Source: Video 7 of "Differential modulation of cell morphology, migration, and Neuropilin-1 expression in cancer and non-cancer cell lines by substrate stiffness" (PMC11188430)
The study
The authors culture tumoral and non-tumoral human cell lines on polyacrylamide hydrogels of different stiffness (0.15, 3.43 and 80 kPa, coated with poly-L-lysine) and examine cell shape, migration and the receptor neuropilin-1 (NRP1). In some experiments NRP1 is knocked down with siRNA.

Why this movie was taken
The file has no caption. From the file order it most likely belongs to the NRP1 knockdown series, in which PC-3 cells (human metastatic prostate cancer line) are filmed on 80 kPa gels, and is probably a control (non-transfected, or mock-transfected without siRNA). The exact condition is unsure. Single panel, phase contrast, no fluorescent marker; grey levels show cell outlines and thickness only. Cells had been on the gel for about 48 h. Frames are 20 s apart, 450 frames, about 2 h 30 min in total. No clock, label or scale bar is visible in the frames shown.

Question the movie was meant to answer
What kinds of membrane protrusion do the cells make (blebs, pseudopodia or both), and do the cells move from their starting positions during the recording?

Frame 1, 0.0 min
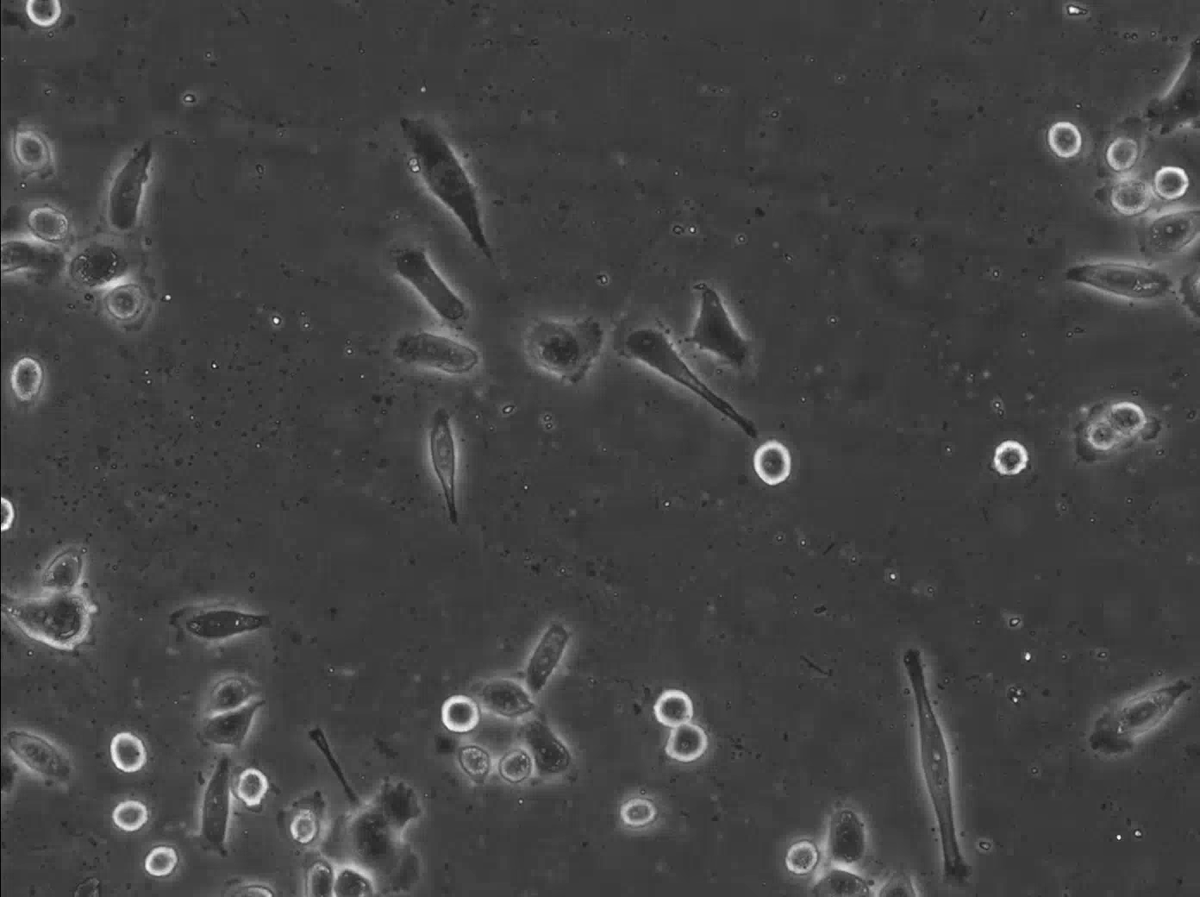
These are probably PC-3 prostate cancer cells on a stiff gel, where they can move by two kinds of protrusion. In pseudopodia, actin polymerises against the membrane and pushes out a flat sheet or process that adhesions can anchor; in blebs, actomyosin contraction drives cytoplasm into membrane that has come away from the cortex, making round bulges that usually swell and retract within a minute or two. Poly-L-lysine holds cells mainly by charge, so integrin grip probably depends on matrix proteins adsorbed from serum or secreted by the cells. NRP1, a co-receptor for VEGF and semaphorins, also influences integrin adhesion in other cells, hence the knockdown; this is probably a control, so it should show the cells' baseline behaviour.

After about 48 h the population is mixed and sparse. Many cells have spread and elongated into spindles, some with long tapered ends, and a central cell surrounds its thick body with a thin, ragged skirt. Near the bottom, a cell combines a broad, ruffled margin with a long, thin process, suggesting front–rear polarity. Other cells remain round and phase-bright, so thick and little spread; they could be poorly attached, dividing or dying. One has a lumpy outline that may be blebs. Movement cannot yet be judged.

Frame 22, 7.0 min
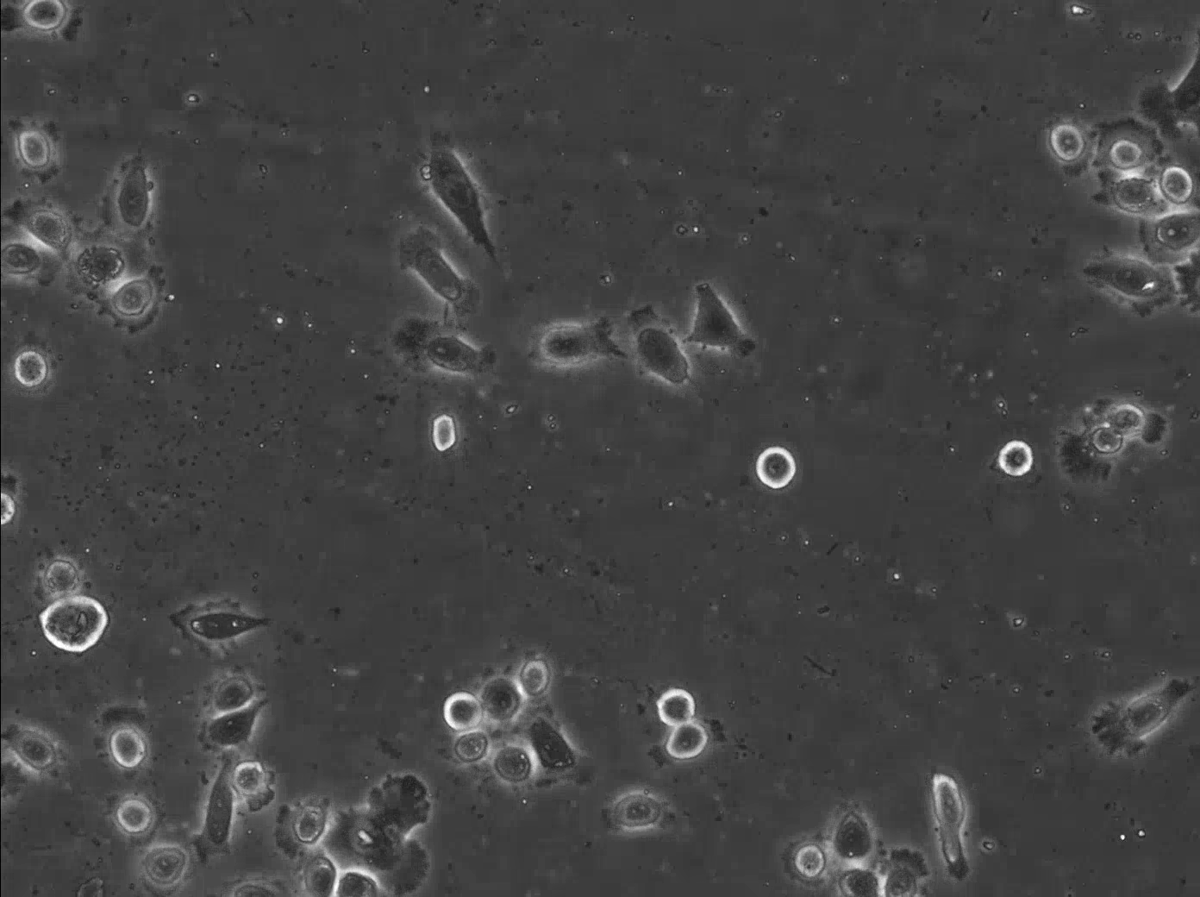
The population is switching from elongated to radial shapes: long processes contract back while flat protrusions emerge around other cells. The lower spindle loses over a third of its length within about a minute, between 2.3 and 3.3 min, and about half by 7 min, as its upper end recoils and its lower end stays anchored. This suggests adhesions failing under stored actomyosin tension. The small central spindle recoils in the same minute, within a single 20 s frame, and the polarised cell loses its thin process, while the club-shaped cell draws in its tail more gradually.

Meanwhile, the doublet at the right and many other cells spread thin, scalloped sheets over several minutes, consistent with actin-driven pseudopodia. Some of the cells I called round and phase-bright now flatten or extend such sheets, so they are alive and can adhere. The large cell at the left edge instead rounds up at about 1 min, leaving a round, phase-bright knob at its old tail that is absorbed over about 3 min. This could be a bleb, or membrane left by the recoil.

The near-synchrony hints at a shared trigger, perhaps handling or a temperature or medium change, shifting the Rho–Rac balance. Most cell bodies stay near their starting positions.

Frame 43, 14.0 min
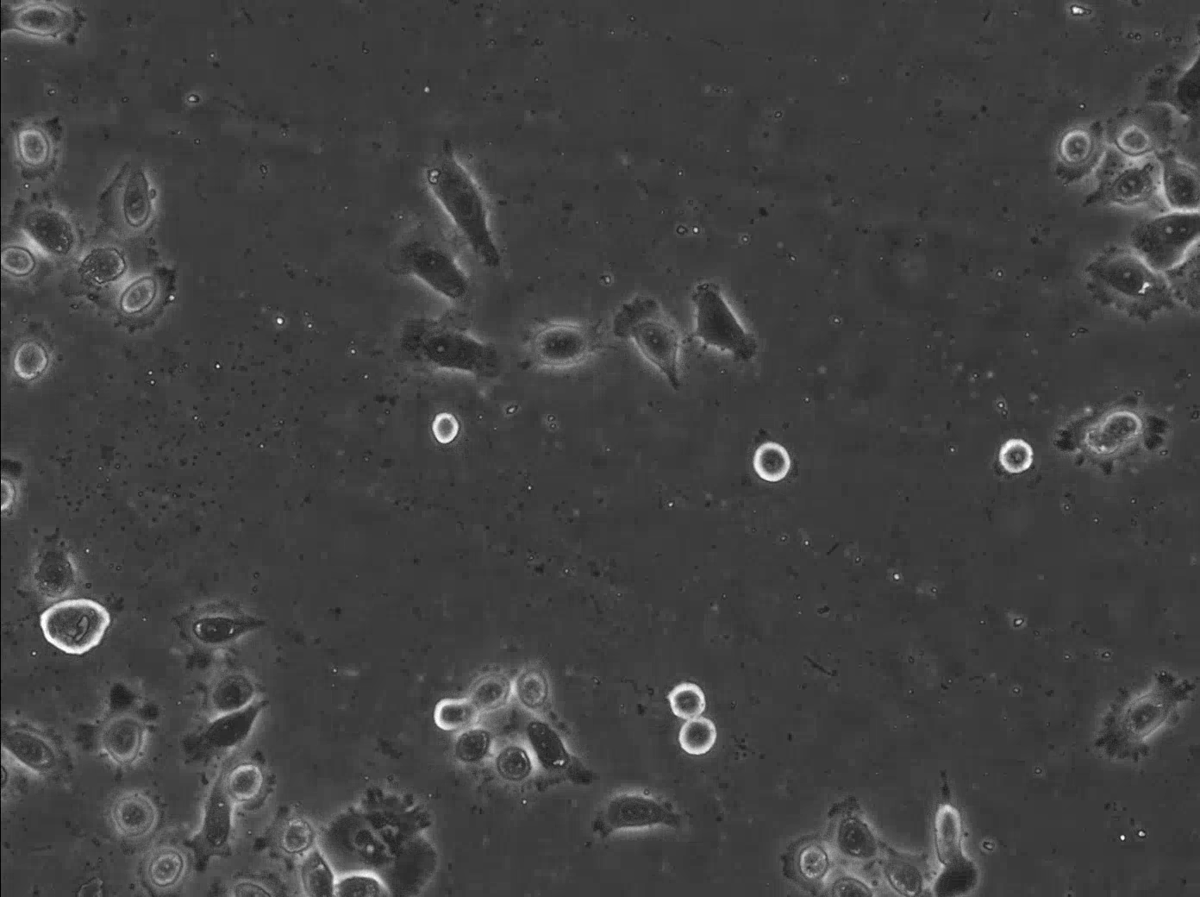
Spreading continues to dominate, and some cells now gain a front and a rear. The lower spindle, now club-shaped, keeps shortening until about 11 min while it spreads a broad, dark lamella at its lower end, leaving fine processes at its upper end, probably retraction fibres. In the central row, the middle of the three cells pairs a scalloped fan with a tapered tail, while its left neighbour withdraws its process and becomes more radial. Over these minutes, Rac–Arp2/3 actin assembly probably wins at one edge while RhoA–myosin contraction pulls in the other.

Several bright cells in the right cluster and at lower left flatten. In the isolated round pair, however, the lower cell withdraws its sheets and rounds up. Such opposing, staggered changes weaken my shared-trigger idea. In the lower central cluster, the bright round cell lengthens by 14 min, which could be anaphase elongation. The "doublet" at the right now shows a single body contour, so it may be one lobed cell or two overlapping ones. I see no clear bleb cycles: isolated round cells stay nearly smooth. Cell bodies shift only slightly, so protrusion is not yet producing sustained migration.

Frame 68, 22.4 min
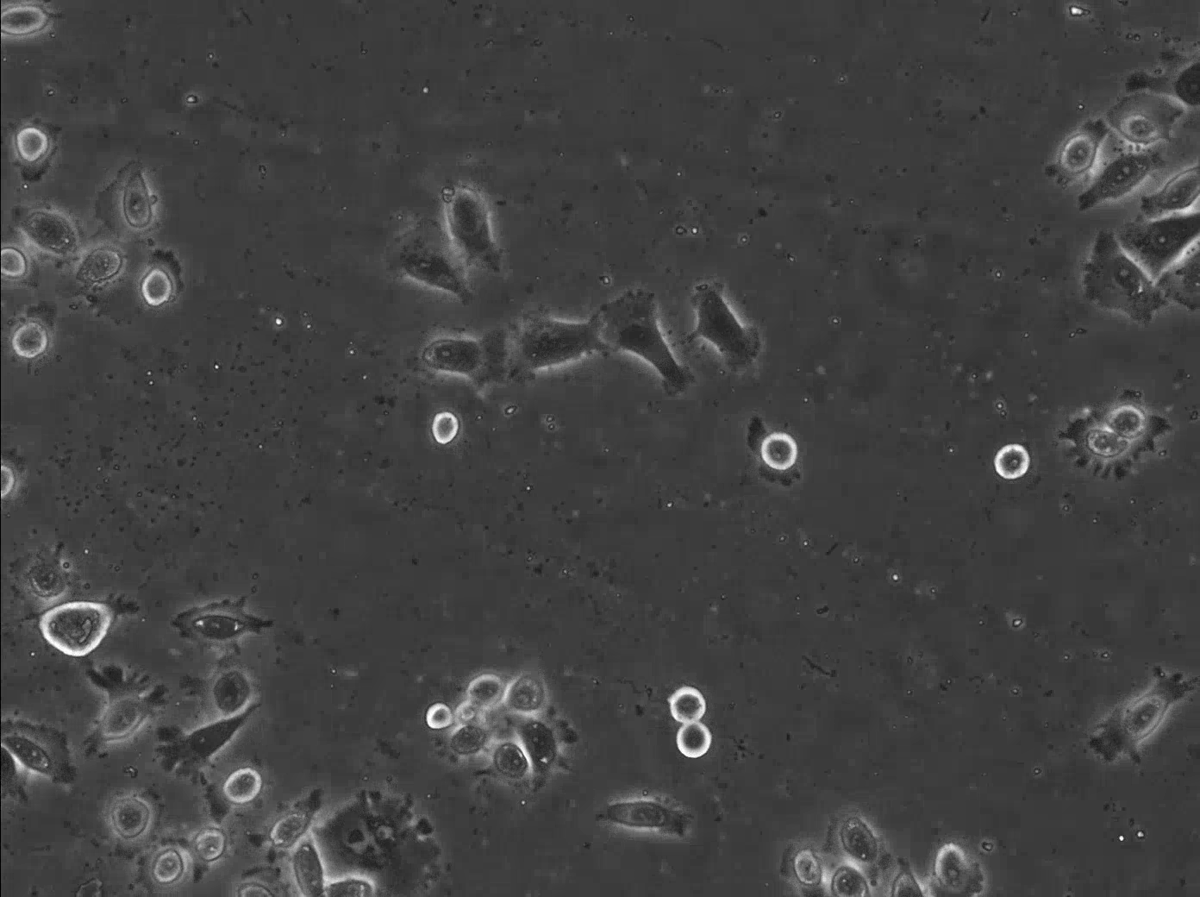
The cells are still remodelling their adhesions more than migrating, and pseudopodia now form even on cells that had looked inert. The isolated round cell below the central row sends flat, dark lobes from under its body from about 17 min, and the large bright cell at the left edge extends ragged processes. Both are therefore alive, probably assembling actin sheets at the gel surface.

The central row spreads into a nearly continuous chain by 18–21 min. Its leftmost cell broadens toward its neighbour while pulling in its far end, but its body barely advances. The shortened lower spindle withdraws its upper process mainly after 18 min, drawing its body toward the anchored end, consistent with myosin-driven rear retraction.

In the lower central cluster, the bright cell that had lengthened by 14 min narrows at its waist by 15.4 min and separates into two small bodies by about 16–18 min. Rounding, elongation and furrowing within a few minutes make cytokinesis much likelier than a large bleb pinching off. The right "doublet" again shows two bodies in a shared skirt, favouring two cells.

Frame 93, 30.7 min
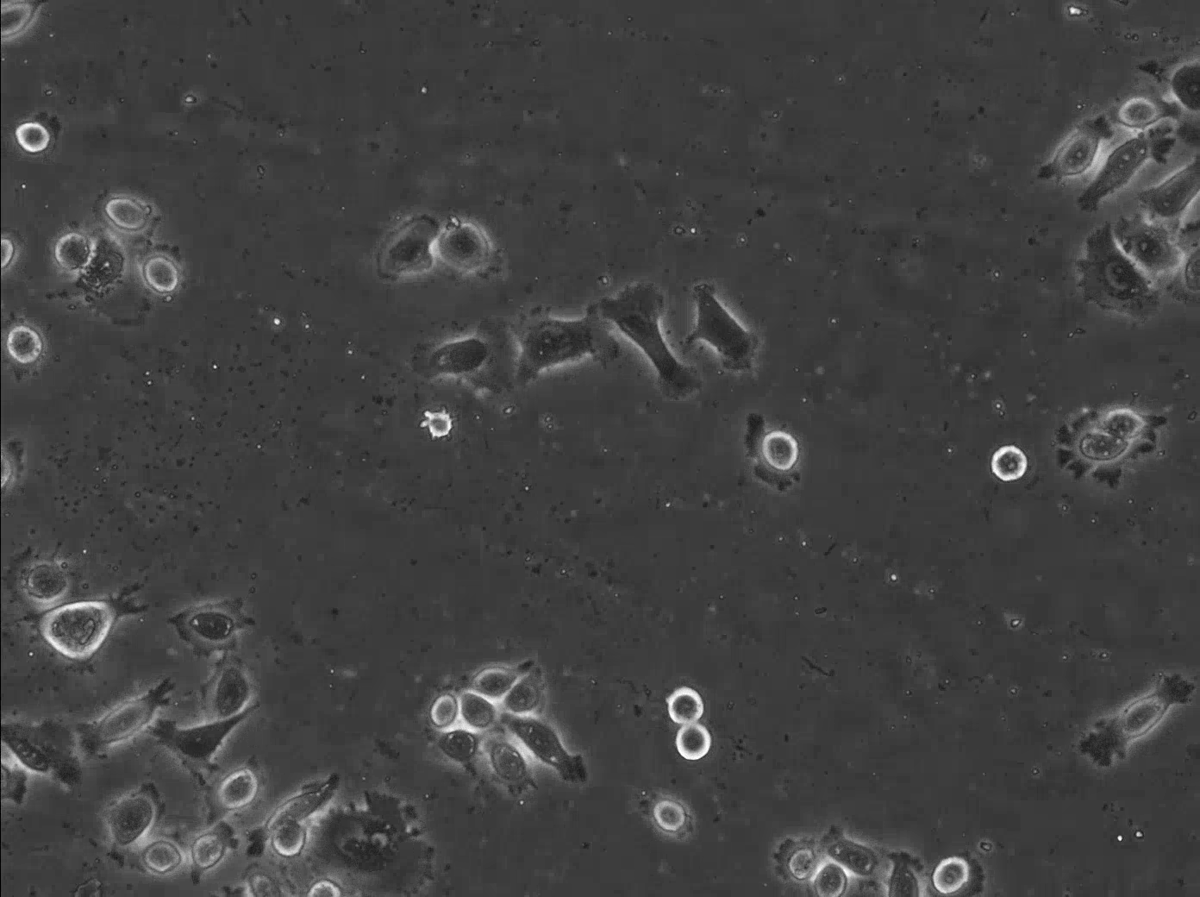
The first cell to make many blebs now appears, and it is barely attached. The small round cell below the left end of the central row stays smooth until about 25 min, roughens by 26.7, and by 29–31 min carries several knobs around a smaller body. Contraction against a detached cortex would explain this, but the shrinkage makes early apoptosis at least as likely. The isolated round cell at the right keeps a nearly smooth outline, so it is not following.

Elsewhere, adhesion turnover continues. The spindle below the round pair collapses between 22.4 and 23.7 min, and the left cell above the central row loses its tail between 29.4 and 30.7; such speed suggests tension releasing failing adhesions. In the left cluster, one cell rounds against a neighbour that flattens. The right-hand spindle instead broadens fans at both ends, which probably pull against each other and limit net movement.

In the lower central cluster, both small bodies enlarge, and one has flattened by 31 min, about 14 min after the furrow closed, so they are daughter cells re-adhering rather than a pinched-off bleb.

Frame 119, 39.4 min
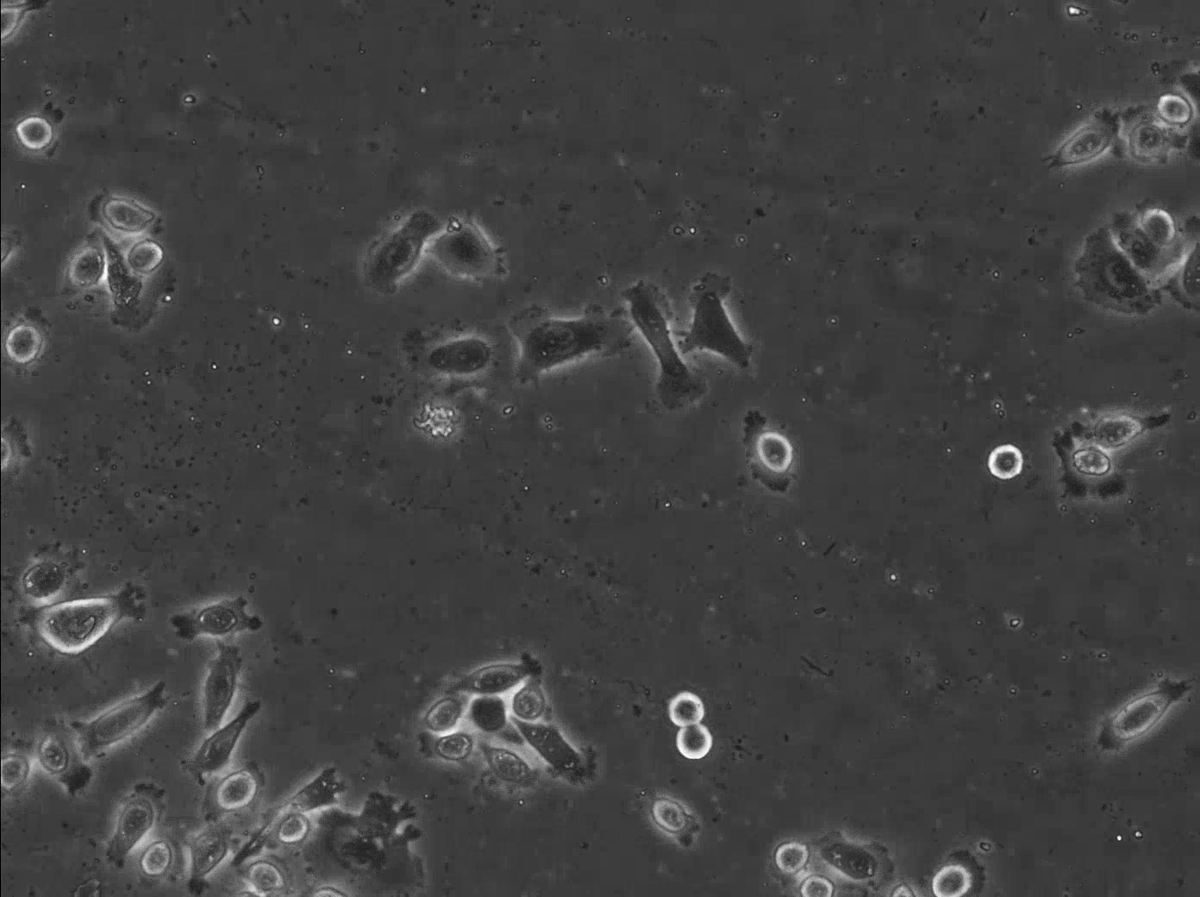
The knobbly round cell below the central row is almost certainly completing apoptosis: its compact body loses its bright rim from about 35 min and becomes a loose cluster of small granules by 39.4. Caspase-activated ROCK1 drives such contraction and blebbing in other cells (PMC8087448), so these blebs should not count as motility. The isolated round cell at the right stays smooth and shows no sustained blebbing.

The right doublet is now clearly two cells. They pull apart gradually, one extending a process outward while the other keeps its skirt on the opposite side; protrusion away from the contact probably drives this, perhaps as contact inhibition.

In the upper-right cluster, two spread cells recoil abruptly, one between 34.1 and 34.7 min and another within a single 20 s frame just before 37.8, contracting against their neighbours as adhesions probably fail under tension. In the central chain, the third cell withdraws its fan from its left neighbour, opening a gap. The right-hand spindle shrinks both opposing fans but keeps a remnant of each and hardly advances.

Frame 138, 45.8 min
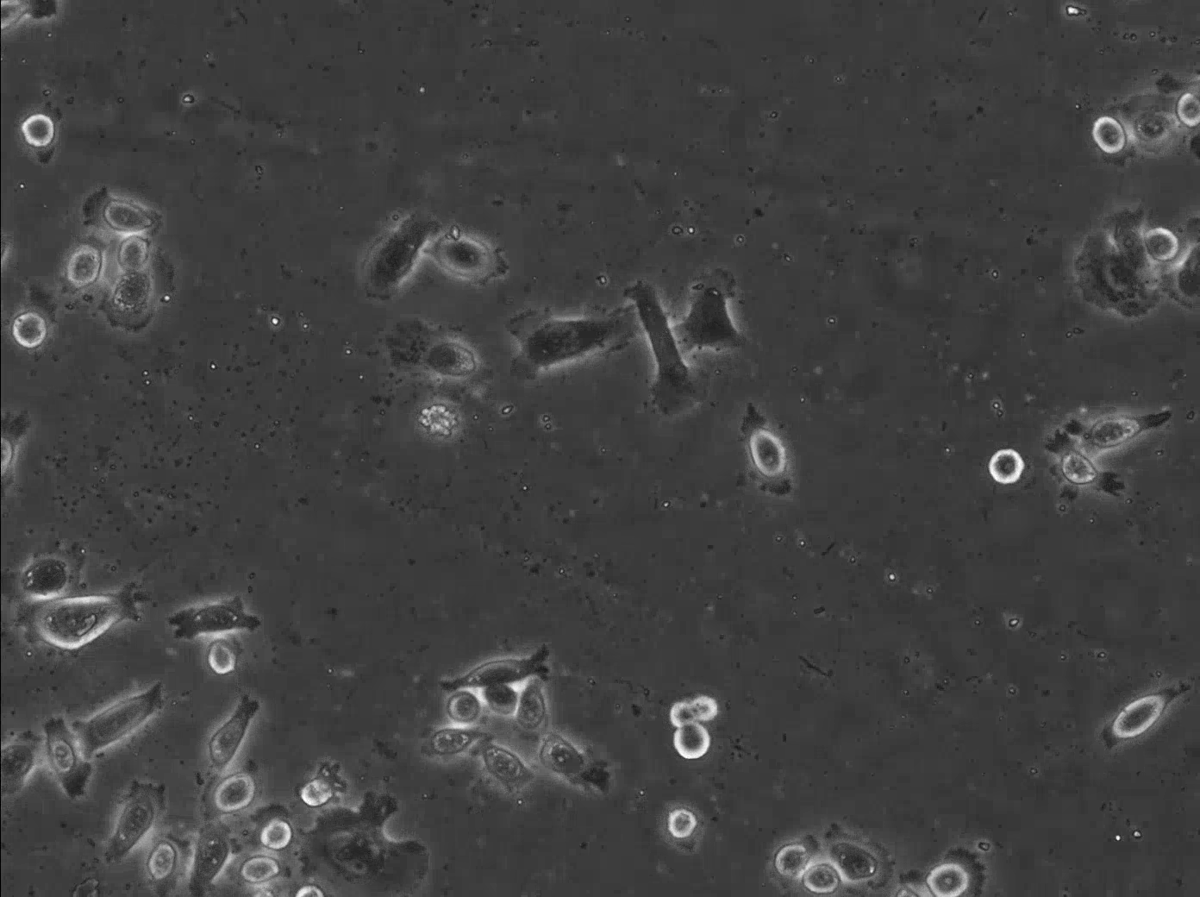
One round cell is probably dividing: the upper member of the isolated round pair stays spherical until about 42.8 min, elongates by 43.8 and has two lobes by 45.8. Anaphase elongation followed by an actomyosin furrow would fit; a large bleb is less likely, and two separated daughters would confirm division.

Elsewhere, adhesion release outpaces migration. The lower-left spindle lets go of its lower end between 41.4 and 42.8 min, then its rounded body draws up against the cell above, probably by myosin contraction toward the surviving attachment. A process-bearing cell nearby rounds into a bright, lumpy body after 42.8; blebs are possible, but no cycles are resolved. In the lower central cluster, one cell withdraws from its neighbour while keeping its outward front, so contraction and protrusion become polarised.

The large ragged cell beside them fills the gaps between its lobes, consistent with actin-driven spreading. The apoptotic remnant barely changes.

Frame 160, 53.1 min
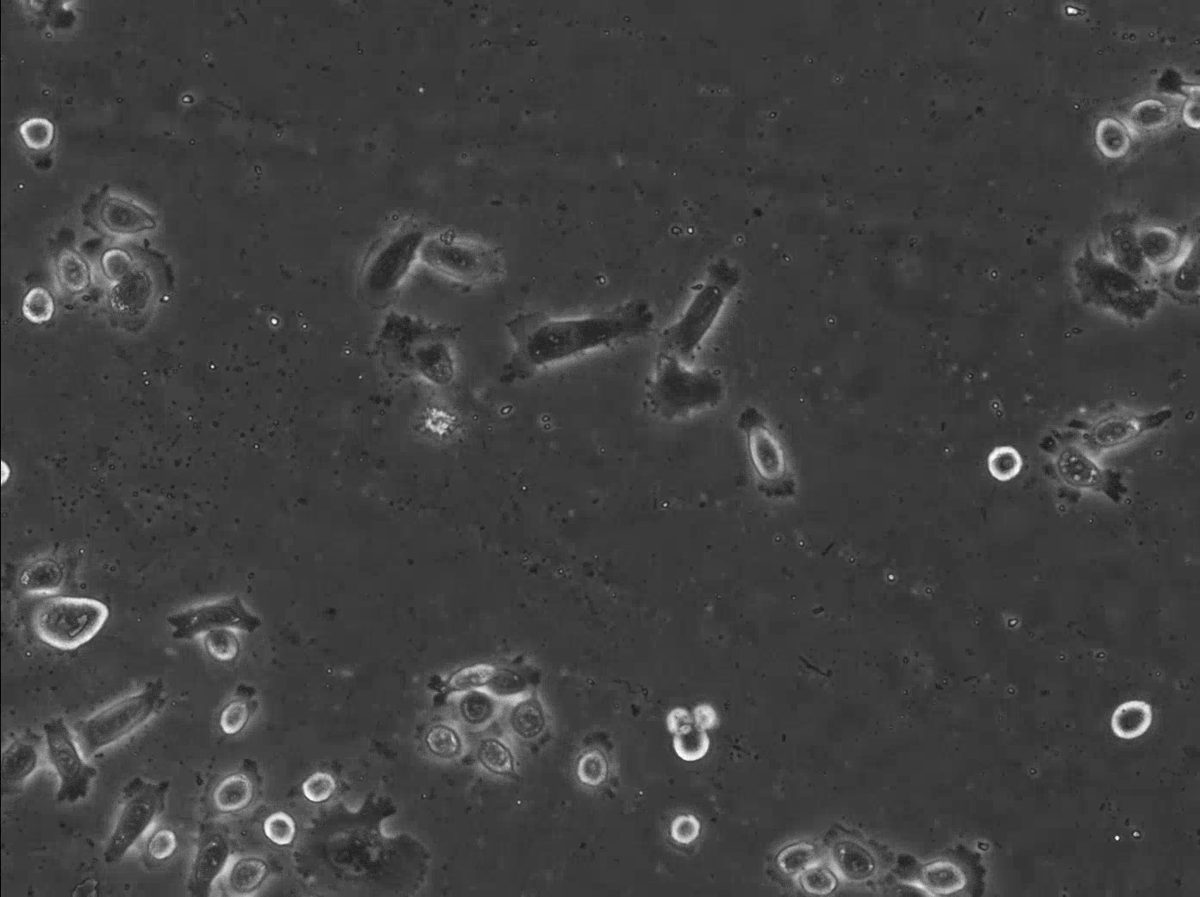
Division is now well supported in the isolated round pair: the two lobes separate into distinct, rounded daughters by about 47 min and stay beside the unchanged lower cell, which argues against a bleb. They have not yet respread.

Elsewhere, rear release is sometimes beginning to move cell bodies. The outer cell of the lower central cluster loses its trailing attachment between 45.8 and 47.1 min, rounds, and ends up slightly farther out, within the sheet it had already anchored. Myosin contraction toward surviving adhesions would do this, a short step of pseudopodial migration. The third cell of the central chain behaves similarly, its upper end recoiling between 50.8 and 51.8 min into its lower fan, while its right neighbour elongates.

Other cells contract without advancing. The large left cell withdraws its process and rounds up. The right-hand spindle becomes a smooth sphere by about 50 min, but gradually over several minutes and from both ends, so rounding to enter mitosis is as likely as failing adhesion. The lumpy lower-left cell becomes smooth, so its lumps were probably retraction folds rather than sustained blebbing.

